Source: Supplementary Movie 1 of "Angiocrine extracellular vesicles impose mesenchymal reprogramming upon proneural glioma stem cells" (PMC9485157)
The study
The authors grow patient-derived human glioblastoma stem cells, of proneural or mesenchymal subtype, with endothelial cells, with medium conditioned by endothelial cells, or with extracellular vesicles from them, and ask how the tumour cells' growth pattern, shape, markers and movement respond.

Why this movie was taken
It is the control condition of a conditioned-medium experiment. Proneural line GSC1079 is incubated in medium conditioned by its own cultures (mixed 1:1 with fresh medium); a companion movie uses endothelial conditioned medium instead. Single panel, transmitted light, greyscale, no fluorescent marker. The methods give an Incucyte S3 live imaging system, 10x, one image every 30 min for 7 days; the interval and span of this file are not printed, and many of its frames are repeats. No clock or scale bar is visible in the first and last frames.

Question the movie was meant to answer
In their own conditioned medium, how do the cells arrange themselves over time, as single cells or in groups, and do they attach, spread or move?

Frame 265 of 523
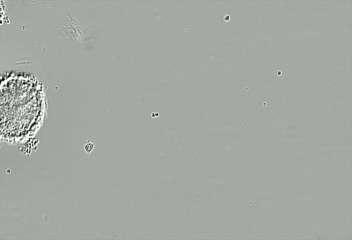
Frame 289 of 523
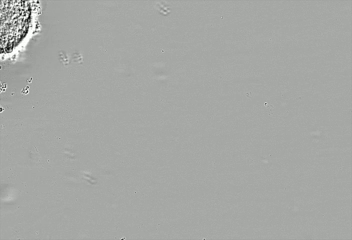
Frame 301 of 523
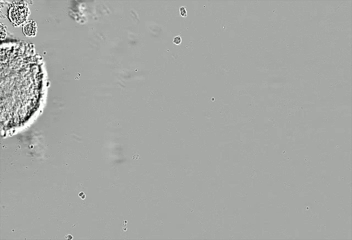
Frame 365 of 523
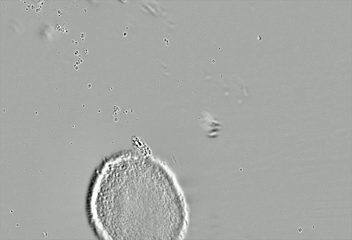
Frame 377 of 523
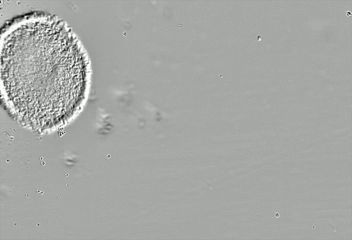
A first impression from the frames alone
A size jump with a lopsided phase: possible fusion of two spheres, then slow rounding. Seen: the large sphere is smoothly oval at 283 and a little taller at 301 (cut by the edge). At 327 it has a slanted flank and an off-centre bulge. At 342 it is clearly bigger, with a granular, cell-crowded shoulder. At 357-377 it is smooth but slightly egg-shaped, and by 445 it is close to symmetric. Using the diameters in the summary, volume about doubles over roughly 225 frames before 283, about doubles again within some 60 frames to 345, and then rises only about 1.5-fold over the last 150. Division alone would not be expected to speed up several-fold and then slow. Inference: two large spheres, both known to be in the well by about 239-265, may have merged off-field. A doubled volume suits two similar partners, and a crowded shoulder followed by rounding suits a fused aggregate relaxing by cell-cell adhesion and cortical tension. The join itself is not seen, and a different, larger sphere drifting in remains possible.

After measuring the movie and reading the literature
A tumour sphere probably grew by merging
In one control film, one floating ball of brain-tumour stem cells grows about one and a half times more than its steady growth allows and is briefly egg-shaped, probably because it merged out of view with a smaller ball, a kind of event already well known in sphere cultures.

Floating glioma stem cell spheres can grow by division or by merging. The claim tested is that the large sphere in this control movie merged with another around frames 301-345. The decisive tests cannot be made here: the join is out of view (0 of 1 seen), spheres are not tracked between images, and there is no whole-well scan or second label.

The movie holds 84 distinct images, about 2 h apart if they span seven days. In 28 usable views the radius separates completely: 13 of 13 up to frame 320 are at most 50.4 px and 15 of 15 from 345 are at least 59.2 px. Above steady growth the rise is 1.55-fold in volume (bootstrap 1.38-1.75), not a doubling. It survives removing the halo, dropping the lopsided views and adding cut views. But a ramp fits as well as a step, so the rise is steep rather than proven sudden.

The shape evidence is weaker than it looks. The cut body at 326 is wider than the earlier sphere, and 345 has axis ratio 1.15, falling to 1.01 at 420. Yet early views with satellites reach 1.10, and Movie 2's sphere, with no merger seen, is at 1.20-1.38.

A candidate partner exists: a radius-37 sphere at 264. Its volume plus growth matches the enlarged sphere with the halo included, but falls roughly 10-20% short once 3-6 px are removed, so small clusters would also be needed. Late second bodies at the frame edge could not be sized, so the partner's survival is not excluded. Movie 3 (GSC157, own vesicles) shows 3 merging episodes by eye, with rounding followed in 1. That supports plausibility in another line; it does not show it in GSC1079.

I put merging with one or more smaller bodies at about 65%, replacement by another sphere at 20%, gradual addition of small clusters at 12%. Mechanism, including adhesion and tension, is untested.

The paper's text and Figs. 2, 3 and 4 do not report merging; Supplementary Figs. 3 and 8 were unavailable. The kind of event is known: PMC3367915 describes neurosphere fusion and says division alone cannot explain sphere size; PMC7387529 and PMC11820107 show spheroid pairs fusing. What is left as new is one probable example in this line, of low interest beyond a caution about reading sphere size as division or clonality.

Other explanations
1. A different larger sphere replaced the first in the field (about 20%). For: identity not tracked over about 2-h gaps, large displacements between images. Against: 13 of 13 small views precede 15 of 15 large ones; no later fitted body of R 45-58. Weak point: later second bodies fit at R 27-32 where usable, but those at 470, 483 and 501 are cut by the edge and could not be sized, so a surviving R 37 sphere is possible.
2. Addition of many small clusters over several images rather than one merger (about 12%). For: the ramp fit is equal to the step, 301 is intermediate, satellites adjoin at 301, 364, 433 and 445, the mass balance needs extra material. Against: the wide body at 326 and the 345 egg shape.
3. Measurement error from halo, edge cutting or squeeze, or flattening of the sphere without volume gain (about 3%). Against: the jump survives halo removal and view selection and persists to the end. Depth is not measured and the squeeze is assumed.
4. A burst of division (under 1%): about 1.5-fold extra growth in about 8 h, then slower growth.

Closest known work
Nearest: PMC3367915 (opened by keyword passages). Neurospheres of varying sizes coalesce and fuse; it cites earlier time-lapse of spontaneous fusion and says proliferation alone cannot account for final sphere size. Same: spheres enlarge by fusing, confounding size and clonality. Differs: normal neural cells, optical trap, fusion seen directly.
PMC7387529 (opened): spheroid pairs fuse within 48 h, drop model. Same: neck and rounding. Differs: eye-derived cells, imposed contact.
PMC11820107 (opened): side-view of tumour spheroid pairs fusing over 100 h. Differs: placed pairs.
PMC4540573 (opened): glioma sphere sizes follow a power law; keyword search found no passage on sphere fusion.
PMC7865010 (abstract only): aggregation confounds mammosphere assays.
Left as new: only a probable, unseen example in line GSC1079.

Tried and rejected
Whole-object segmentation: merged satellites with the sphere; replaced by radial-edge fits. Views 133, 226, 276, 289, 301, 326, 339 and 508 left out of the main fit as edge-cut; restoring them keeps a step (1.43-1.60-fold) but shrinks its lead over smooth growth to -90.5 against -86.8 with all views. Single exponential, quadratic, cubic and one-kink curves rejected; a ramp could not be rejected. Axis ratio as proof of fusion rejected: pre-jump views reach 1.10 and Movie 2's unmerged sphere measures 1.20-1.38. Movie 3 area tracking too noisy for kinetics or volume additivity. Sizes of second bodies at 239, 483 and 501 could not be fitted. Squeeze not measurable from cells a few pixels wide.

